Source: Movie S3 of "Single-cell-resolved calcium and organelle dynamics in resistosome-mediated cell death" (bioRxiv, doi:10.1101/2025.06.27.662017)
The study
The authors use live confocal imaging of Nicotiana benthamiana leaves to follow single cells after activation of NRC4, a plant intracellular immune receptor (helper NLR). A copper-inducible system switches on the pathogen effector AVRblb2, which is recognised by the sensor receptor Rpi-blb2, which in turn works through NRC4.

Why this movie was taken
It follows functional, wild-type NRC4 tagged with GFP, for comparison with a mutant version (NRC4 3A) filmed separately. Leaves of nrc2/3/4 knockout plants transiently express NRC4-GFP, untagged Rpi-blb2, copper-inducible AVRblb2 and the copper-responsive activator CUP2-p65. Two days after agroinfiltration, copper solution was infiltrated and leaf discs were mounted for imaging, with focus at the cell periphery. Left: NRC4-GFP (yellow); middle: bright field; right: merge. The printed clock runs from 00:00:00 to 01:44:28, read as h:min:s; the exact delay between copper and the first frame is not stated. Scale bar 20 µm.

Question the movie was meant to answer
After the effector is induced, do the distribution and movement of NRC4-GFP and the appearance of the cells change, and if so how and when?

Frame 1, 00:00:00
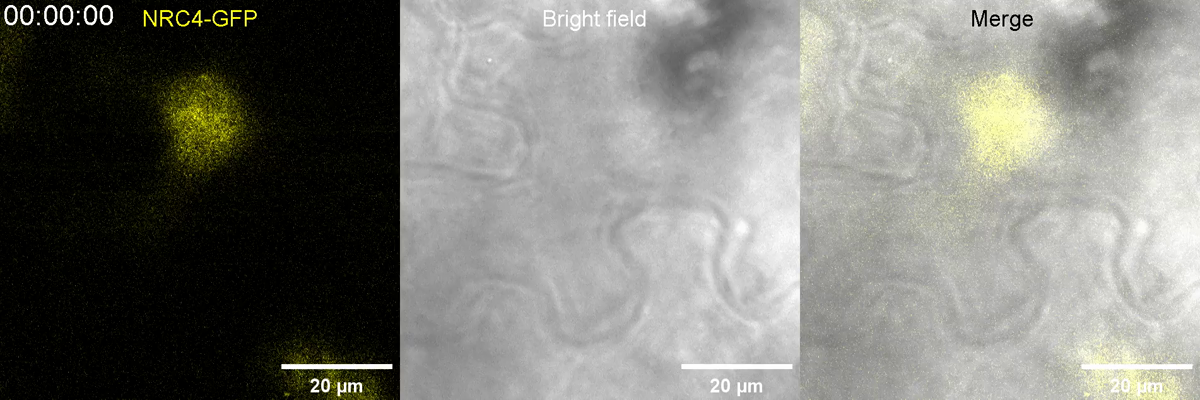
These are leaf epidermal pavement cells, whose lobed, interlocking walls show in bright field. In such cells a large central vacuole normally presses the cytoplasm into a thin, streaming layer beneath the plasma membrane. NRC4 is a helper immune receptor: Rpi-blb2 senses the effector AVRblb2 and signals through it. From other work, resting NRC4 is largely cytoplasmic, whereas activated NRC4 assembles into resistosomes that gather as puncta at the plasma membrane, where they are thought to let calcium in and trigger hypersensitive cell death. Because the plants lack their own NRC2, NRC3 and NRC4, the tagged protein supplies the NRC4 function. Copper, acting through CUP2-p65, should switch on AVRblb2, so the cells must first make the effector before the receptor can respond.

For now NRC4 looks unassembled. It forms a diffuse, grainy patch about 15 µm across, with weaker patches at the field edges and no discrete puncta. The patch is probably cortical cytoplasm where the shallow focal plane grazes a domed cell; the dark areas may simply lie out of focus or belong to cells expressing little NRC4. The walls are smooth and continuous, with no obvious sign of collapse. A single frame cannot show whether the cytoplasm is streaming.

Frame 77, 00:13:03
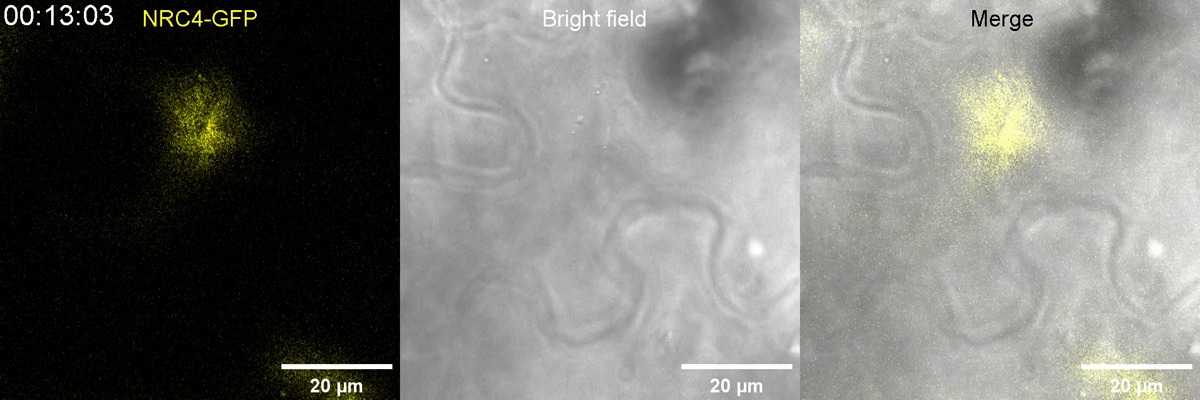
Over these 13 minutes the cytoplasm stays mobile, and NRC4 shows no clear switch to an assembled state. Within the patch, NRC4 briefly outlines a diagonal streak at about 4 min, returns to a more even haze, then concentrates in a different off-centre area by 13 min. Such shifting densities fit cytoplasm flowing and thickening between vacuole and plasma membrane. Small granules in bright field also change position, and a refractile body, probably an organelle, wanders several micrometres back and forth while the walls beside it hold their place, so this is motion inside the cell.

One faint spot at the patch's upper edge persists from the outset, so my earlier "no discrete puncta" was too absolute; a lone pre-existing spot is weak evidence of resistosomes. The patch becomes patchier and its rim fainter, perhaps from cytoplasm redistributing, though slight focus drift or bleaching could contribute. The cells probably have not yet mounted a visible NRC4 response.

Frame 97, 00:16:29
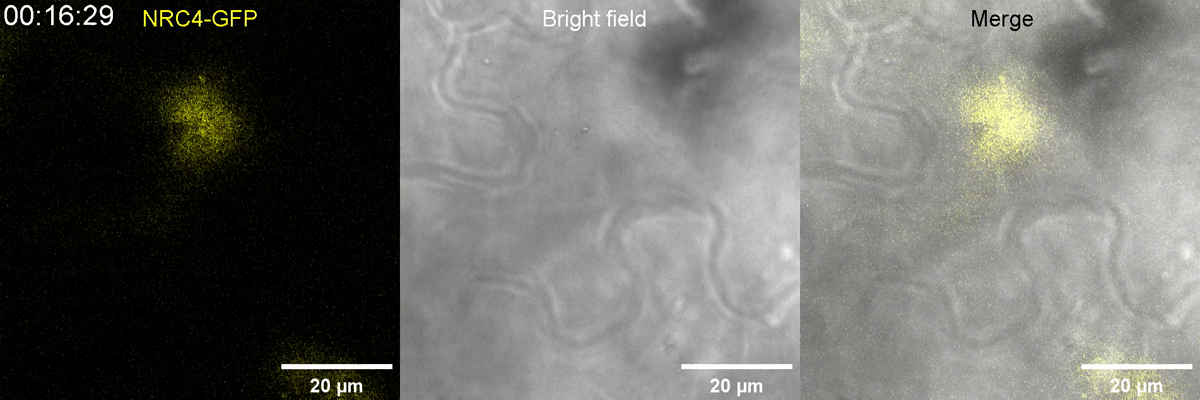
The cytoplasm is still moving and NRC4 has still not visibly assembled. The dense area that NRC4 marked at 13 min becomes a short streak within the next minute, then breaks up, and by about 15 min the patch is again an even haze. This reversal supports the earlier reading of passing cytoplasm: membrane-anchored resistosomes would be expected to persist and multiply as puncta. The lone spot at the patch's upper edge stays in place without being joined by others, so it is probably unrelated to induction.

The refractile body rests until nearly 15 min, then drifts about 5 µm in under two minutes, dimming as if leaving focus. That is far slower than the several µm per second typical of fast streaming, so it probably sits in slow cortical cytoplasm or is intermittently tethered. Small granules elsewhere keep changing position. The walls hold their course; their sharper double outlines probably reflect slight focus drift, so they give no sign of collapse.

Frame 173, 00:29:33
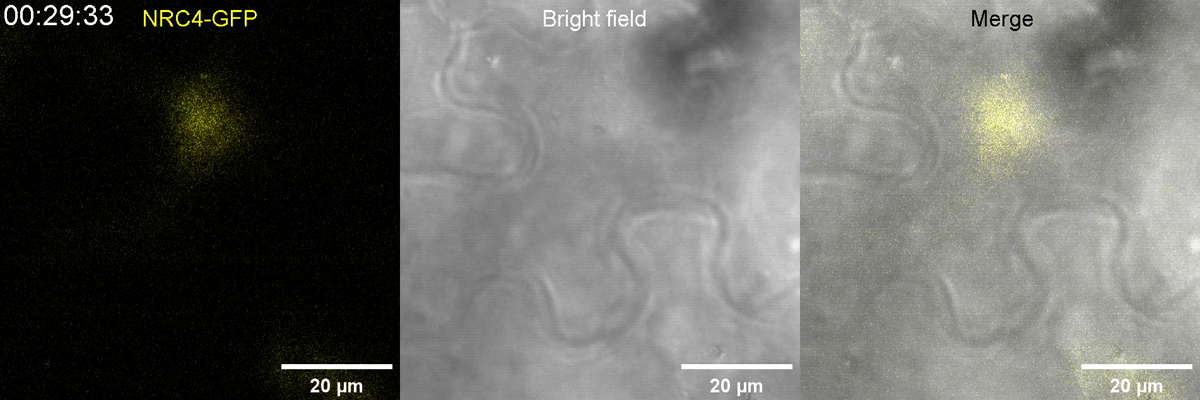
The cytoplasm keeps rearranging, and NRC4 still shows no lasting assembled state. At about 18.5 min NRC4 concentrates in bright, short bands around a darker gap. Two minutes later it spreads into a broader patch with a crisper edge, and by 23 min it has contracted to a softer haze. Such reversals again fit cytoplasm flowing around vacuole or organelles that exclude the protein, not stable membrane resistosomes. A thin line crosses the bright-field view beside a wall lobe at 18.5 min and is gone by the next view, possibly a transient cytoplasmic strand. Granules come and go, and a refractile body is newly visible in the upper lobe by 29.5 min, so the contents remain mobile.

NRC4 ends dimmer in both this patch and the one at the lower field edge. The wall outlines also change, so focus drift, perhaps with bleaching, is likelier than protein loss. The lone spot persists without multiplying, and the walls stay continuous: no sign yet of activation or death.

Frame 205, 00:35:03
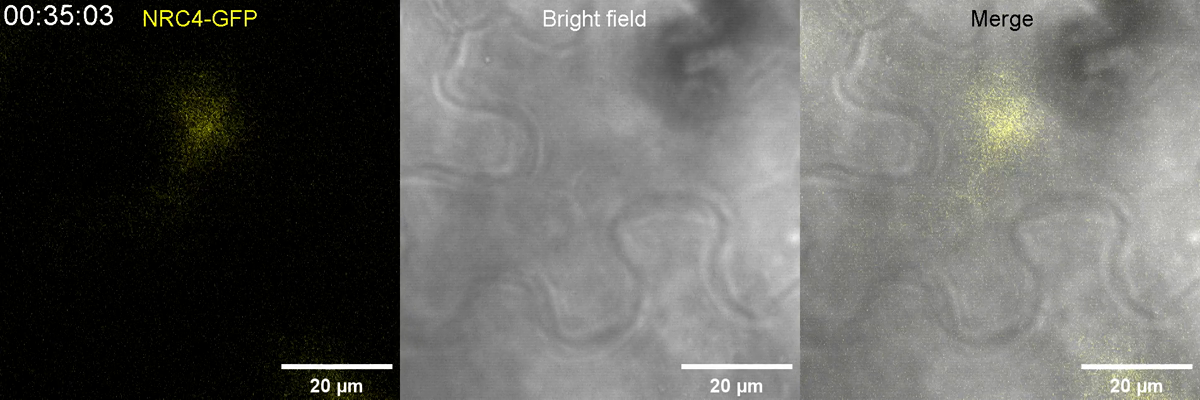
The cytoplasm is still flowing and reshaping, and NRC4 has not settled into an assembled state. NRC4 gathers in the middle of the patch at about 31.5 min, loosens within a minute, then forms a band beneath a small darker gap at 33 min. By 34.5 min it lies along a slanting streak at the patch's lower edge, and by 35 min that streak is gone, leaving a dimmer haze with a faint tail toward the cell's interior. The streak is probably a cytoplasmic strand passing through the focal plane, with vacuole or an organelle filling the gap. Fine lines that come and go in bright field near the wall lobes fit such strands, and the upper lobe's refractile body has left view within a minute.

The lone NRC4 spot is still distinct at about 34 min, then dims with the rest of the patch but stays traceable in the same place at 35 min. It is therefore a fixed structure that cytoplasmic flow does not carry away, but it stays single and gives no evidence of new assembly. The walls stay continuous, and the continued motion suggests the cells are alive, with no visible death response yet.

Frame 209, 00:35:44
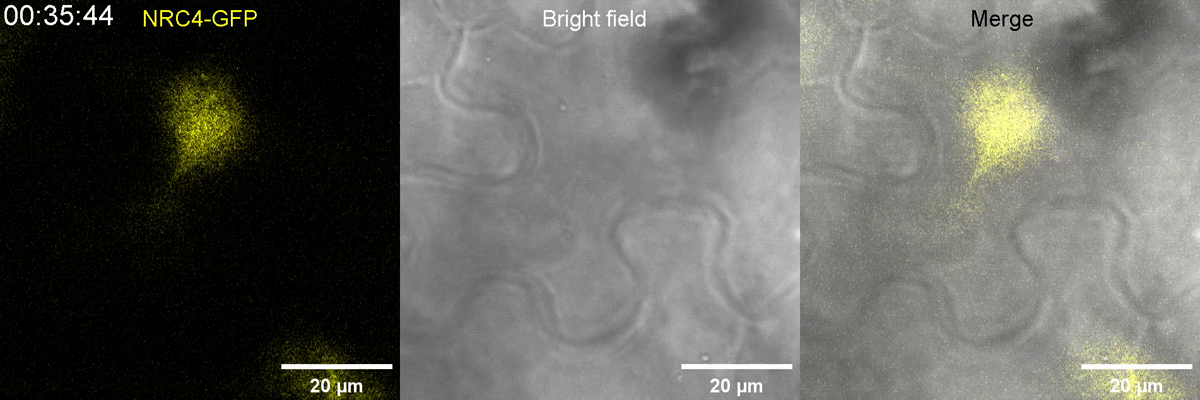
The cytoplasm is probably much as it was, but more of it has come into the focal plane. Within about 20 s NRC4 brightens sharply in this patch, in the one at the lower field edge and faintly at the upper left, then partly dims by 35:44. New synthesis could not plausibly raise and lower GFP so fast in separate places, so a focus shift is the likeliest cause. The recovery also argues that earlier dimming was largely focus drift rather than protein loss or bleaching.

The brighter view at 35:23 shows NRC4 as an uneven mesh with darker gaps, probably cytoplasm around organelles or vacuole that exclude it. The mesh continues into a tapering strand toward the cell's interior, still visible as a thin tail at 35:44, supporting the strand reading.

The lone spot at the patch's upper edge sharpens again in the same place, so its dimming just before was a matter of focus. No field of puncta has formed. Granules still change position and the walls stay continuous, with no sign of death.

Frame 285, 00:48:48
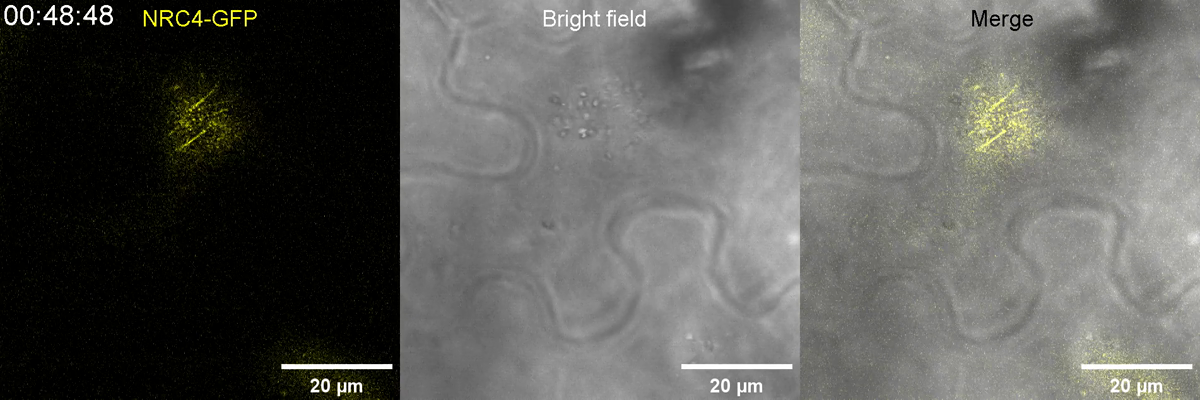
Between about 40.5 and 42 min NRC4 changes state in this cell: the even haze gives way to thin, straight filaments and small puncta, probably the first sign of activation. A faint trace of the pattern is present by about 41 min, and filaments about 6 to 7 µm long, partly beaded, are plain by 41:55. They hold place to within about half a micrometre up to 48:48, unlike the earlier drifting streaks, so NRC4 is probably anchored at the cell cortex, along cytoskeleton or membrane; no marker identifies the track.

At 46:44 a brief brightening, probably focus, reveals more filaments and spots across the cell and into its tail. Focus alone is an unlikely cause of the switch, since the bright view at 35:23 showed only a mesh, and NRC4 at the lower field edge stays diffuse.

Refractile granules enter the same region from about 40.5 min, as the first hints of filaments emerge, and multiply to a cluster by 44:40, probably organelles gathering at the cortex or being exposed as cytoplasm reorganises. They keep moving: every 20 s they are rearranged while the filaments stay put. At this spacing, directed transport cannot be told from free jostling. The walls stay continuous, with no collapse yet.

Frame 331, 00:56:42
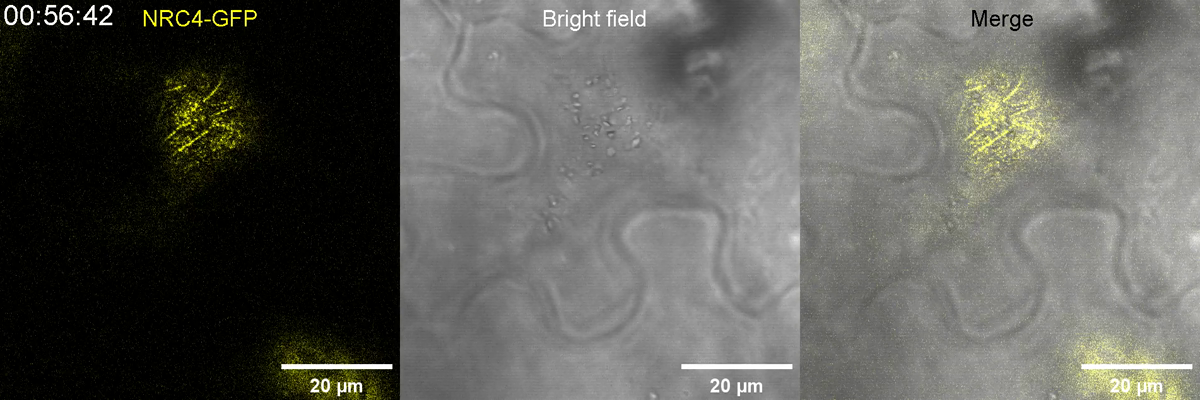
NRC4 holds and probably extends its assembled state while the cytoplasm around it keeps moving. The two main filaments keep nearly the same position and slant throughout these eight minutes, now about 14 minutes since they were first seen. Short filaments and bright puncta between them become more distinct, most clearly at 56:42, when a filament near the top looks gently curved. Part of that last gain is probably focus, because the still diffuse NRC4 at the lower field edge brightens too.

The refractile granules, by contrast, rearrange from one view to the next, and by 56:42 they spread from the patch into the cell's tail. They were therefore not settling into a fixed cluster, as I had suggested. Free cytoplasmic NRC4 would be expected to shift with such traffic, so the filaments are probably anchored to cortical cytoskeleton or membrane, though this does not prove they are resistosomes.

Faint rounded outlines appear beside the neighbouring wall lobe from about 53 min, perhaps organelles or small vacuolar compartments. The walls remain continuous and organelle motion persists, so NRC4 reorganisation precedes any visible collapse.

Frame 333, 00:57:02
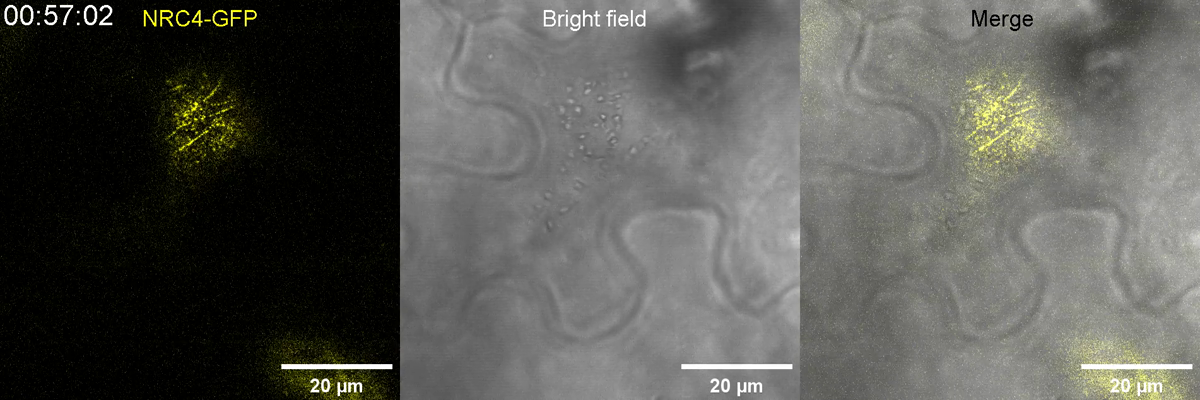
NRC4 keeps its assembled form over these 20 seconds, with no new phase of the response. The long lower filament and the shorter parallel ones hold their position and slant, and they stay sharp while the diffuse NRC4 in the cell's tail and at the lower field edge fades. Loss of signal in separate places within seconds, as the refractile granules also turn brighter-centred, points to a small focus shift rather than protein loss. That the filaments outlast the haze suggests they lie in a thin layer, probably the cortex just beneath the plasma membrane, while the haze comes from cytoplasm at a slightly different depth.

The filament near the top that looked curved at 56:42 now shows less of its outer, bent end. The same curve was visible in the bright view near 46 min, so the bend is a lasting feature of this filament and its apparent straightening is probably focal. Its track is thus not strictly straight, which fits a cortical structure. The granules have again shifted among themselves, so organelles still move past the steadier filaments. The walls are unchanged, with no sign of collapse.

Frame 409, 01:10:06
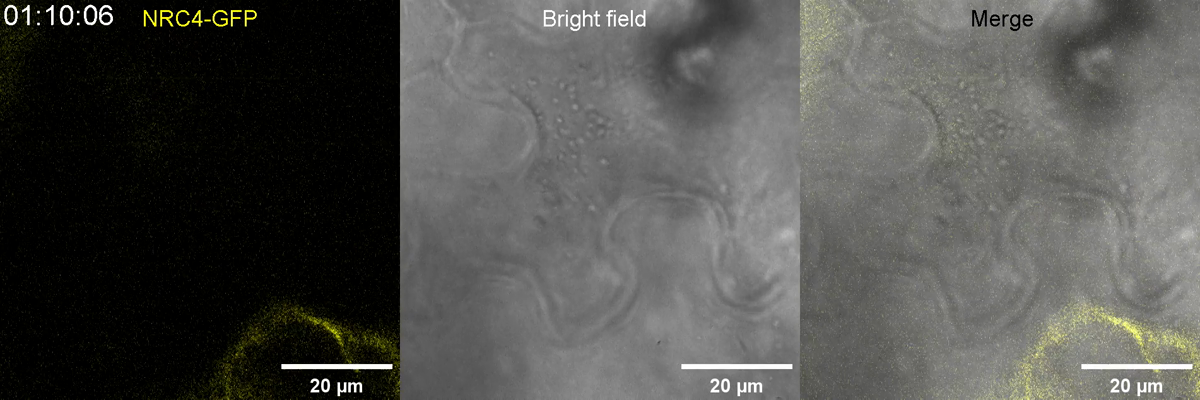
The organelles of the upper cell stop moving during this interval, the clearest sign yet that the cell which assembled NRC4 is failing. Until about 64 min its refractile granules rearrange completely every 20 s; between about 64.5 and 67 min they freeze, and the same granules then keep their places from view to view, still crisp at 67 to 69 min. This comes some 23 to 26 min after the first filaments. Arrested transport or gelling of the cytoplasm could explain it. Granules in the lower cell still move.

Before that, the NRC4 assembly is most extensive at about 59 to 62 min, when filaments and puncta fill the patch and continue into its tail, with a filament along the edge nearest the wall lobe. From about 63.5 min it dims but does not disassemble: the pattern stays registered to within about 0.7 µm, its last sharp part lies beside the wall lobe, and at 69:25 puncta flash up across the whole cell before all vanish at 70:06. Meanwhile NRC4 in the lower cell opens from a cap into a ring, then a wide contour. The upper cell's domed surface has probably begun to sink relative to its neighbour, as lost turgor would cause, with focus shifts added. The walls stay continuous.

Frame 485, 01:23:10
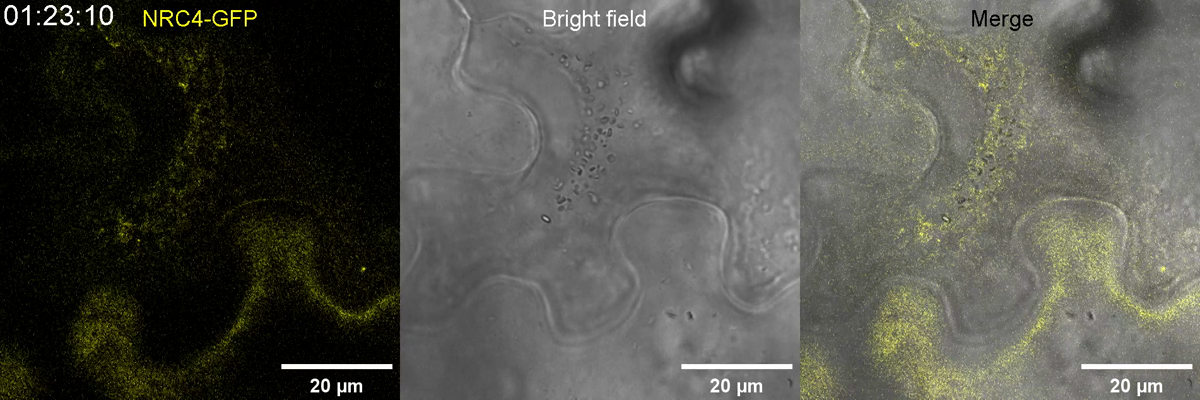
The upper cell's protoplast pulls away from its wall: this is cell collapse. NRC4 reappears within 20 s of 70:06, and by 70:47 puncta and short segments cover the whole cortex and line the facing wall lobe. From about 75 min the arrested granules beside that lobe begin to leave it. The NRC4-lined edge follows, and an NRC4-free crescent opens against a wall that stays put, about 6 µm wide at 80:25 and 10 µm at 83:10. The edge moves at roughly 1.4 µm per minute, and the granules travel with it, nearly keeping their arrangement, so this is displacement of the cell body rather than a change of optical section. It was probably the plasma membrane that lined the wall, but no membrane marker shows this. Protoplast shrinkage is recorded in most plant cell deaths (PMC7604285).

NRC4 disappears again at 74:34 and is back by 75:15, as the cell leaves and re-enters focus. The curved and some parallel filaments are still recognisable at 71 min, so the assemblies persist into collapse.

The lower cell keeps diffuse NRC4, which marks cytoplasmic strands at 71 min, and its granules keep moving. The neighbours therefore respond asynchronously, perhaps because transient expression differs.

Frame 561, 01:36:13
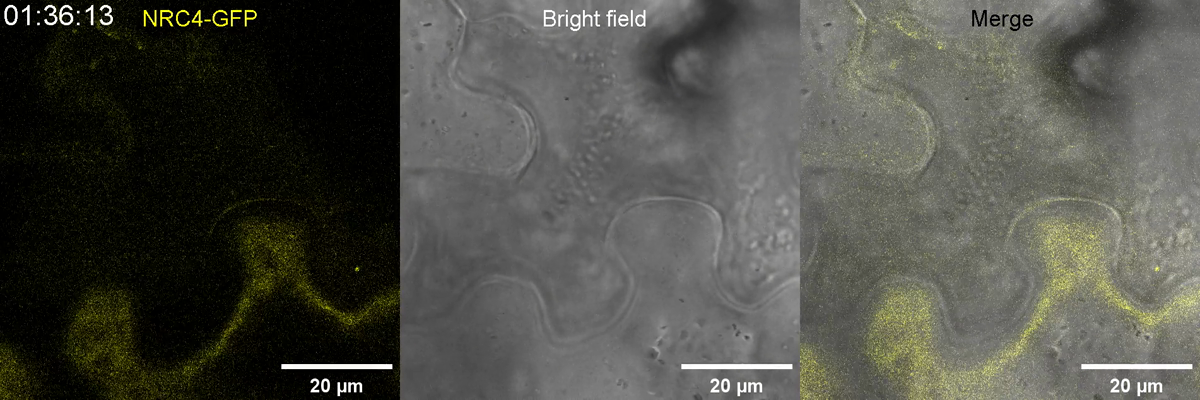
The upper cell completes its collapse and then lies still. Its protoplast edge goes on retreating from the wall lobe until about 86 min, when the NRC4-free gap is about 12 µm wide, and then stops. The organelles, already arrested, keep their places for the rest of the interval, unlike the granules in the lower cell, which go on moving. Loss of turgor and water is the likely cause, since the wall keeps its shape while the contents shrink away from it.

NRC4 in the retracted cell fades over the same minutes: its band dims by 25 min past the hour, puncta sharpen again near the upper wall at about 29 min, then almost vanish by 34 min. In the lower cell NRC4 traces a contour along the lobe walls at 29.5 min, then retreats into small patches, so the section went deeper and then shallower. Yet by 36 min the lower cell looks much as it did at 23 min, while the upper cell's puncta have not returned and its organelles are blurred. A shared focus shift cannot explain that difference; the collapsed cell has probably sunk, and it may also have lost NRC4. The lower cell's NRC4 stays diffuse, consistent with no response yet. No dye reports death directly.

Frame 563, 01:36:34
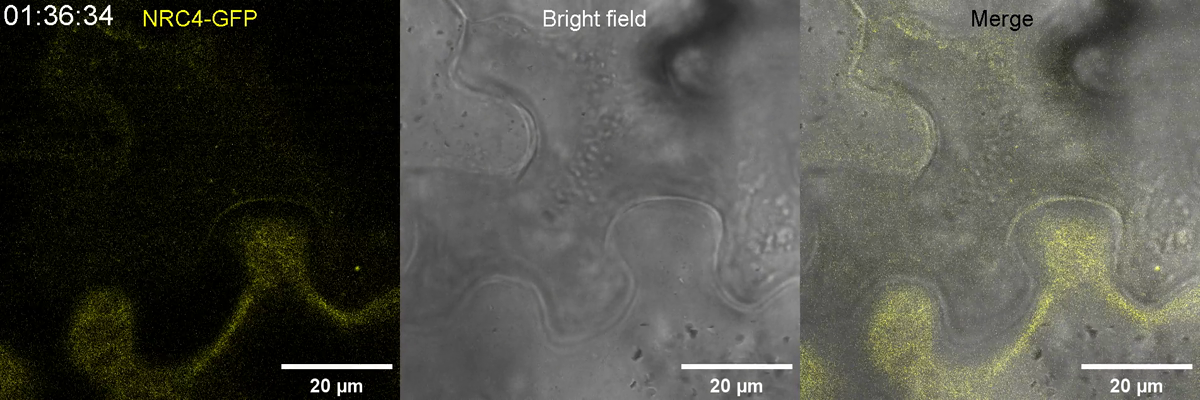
The two cells are now in opposite states: the lower cell's cytoplasm is still streaming, while the collapsed upper cell does not move. Granules in the lower cell change position by several micrometres over these 20 seconds, but the upper cell's column of organelles stays in place, still about 12 µm back from the wall lobe. Its organelles are blurred, but their arrangement is the one they have kept for about ten minutes, so this is arrest rather than slow streaming.

In the lower cell, NRC4 stays diffuse. A darker gap in its central lobe fills in, and the band below the lobe looks slightly narrower, probably from moving cytoplasm or a slight focus change.

A thin NRC4-channel arc follows the tip of that lobe's wall, about 4 µm beyond the diffuse patch, in both views. It could be cortical NRC4 on either side of the wall, or wall autofluorescence. Unlike the upper cell's gap, this one doesn't show a retracting protoplast, since the patch filled the lobe nearly to the arc when a deeper section was seen at about 29 min past the hour. The upper cell's field of puncta has not returned, and the walls are unchanged.

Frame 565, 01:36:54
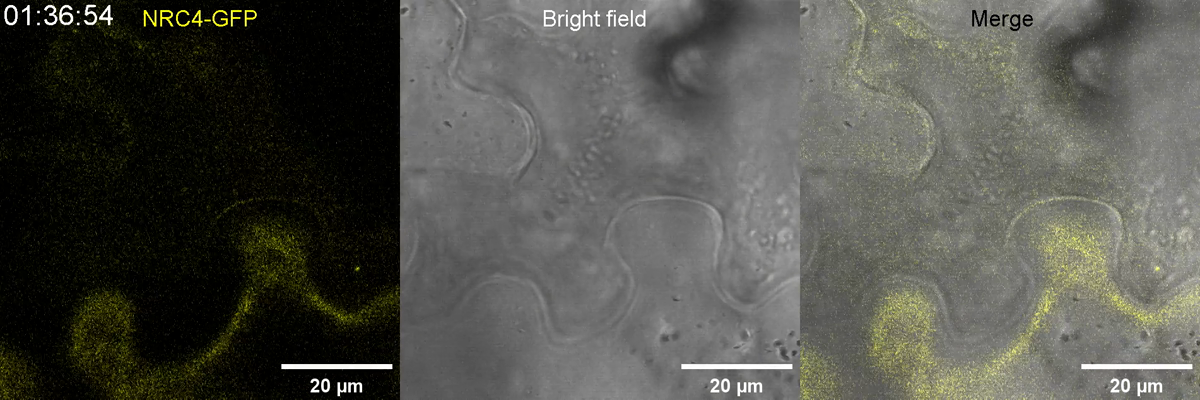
The lower cell's cytoplasm keeps streaming, and its NRC4 still behaves as a diffuse, mobile pool. The darker gap that had filled in within its central lobe opens again 20 seconds later, leaving NRC4 arched around it, while the band below becomes more uneven. This quick reversal fits cytoplasm shifting around vacuole or an organelle rather than assembly. Granules in this cell again change position by several micrometres.

The upper cell stays collapsed, its organelle column unmoved for a second 20-second interval and its edge still withdrawn from the wall lobe. Its filaments and field of puncta have not returned. One small spot does persist in both views beside the lower cell's lobe, apparently on the upper cell's side of the wall, and may be a remnant of the assembly.

The thin arc at the lobe tip looks fainter and more broken, close to noise, and its distance from the diffuse NRC4 does not clearly widen. The walls stay continuous, so the lower cell shows neither protoplast retraction nor death beside a neighbour whose protoplast has shrunk.

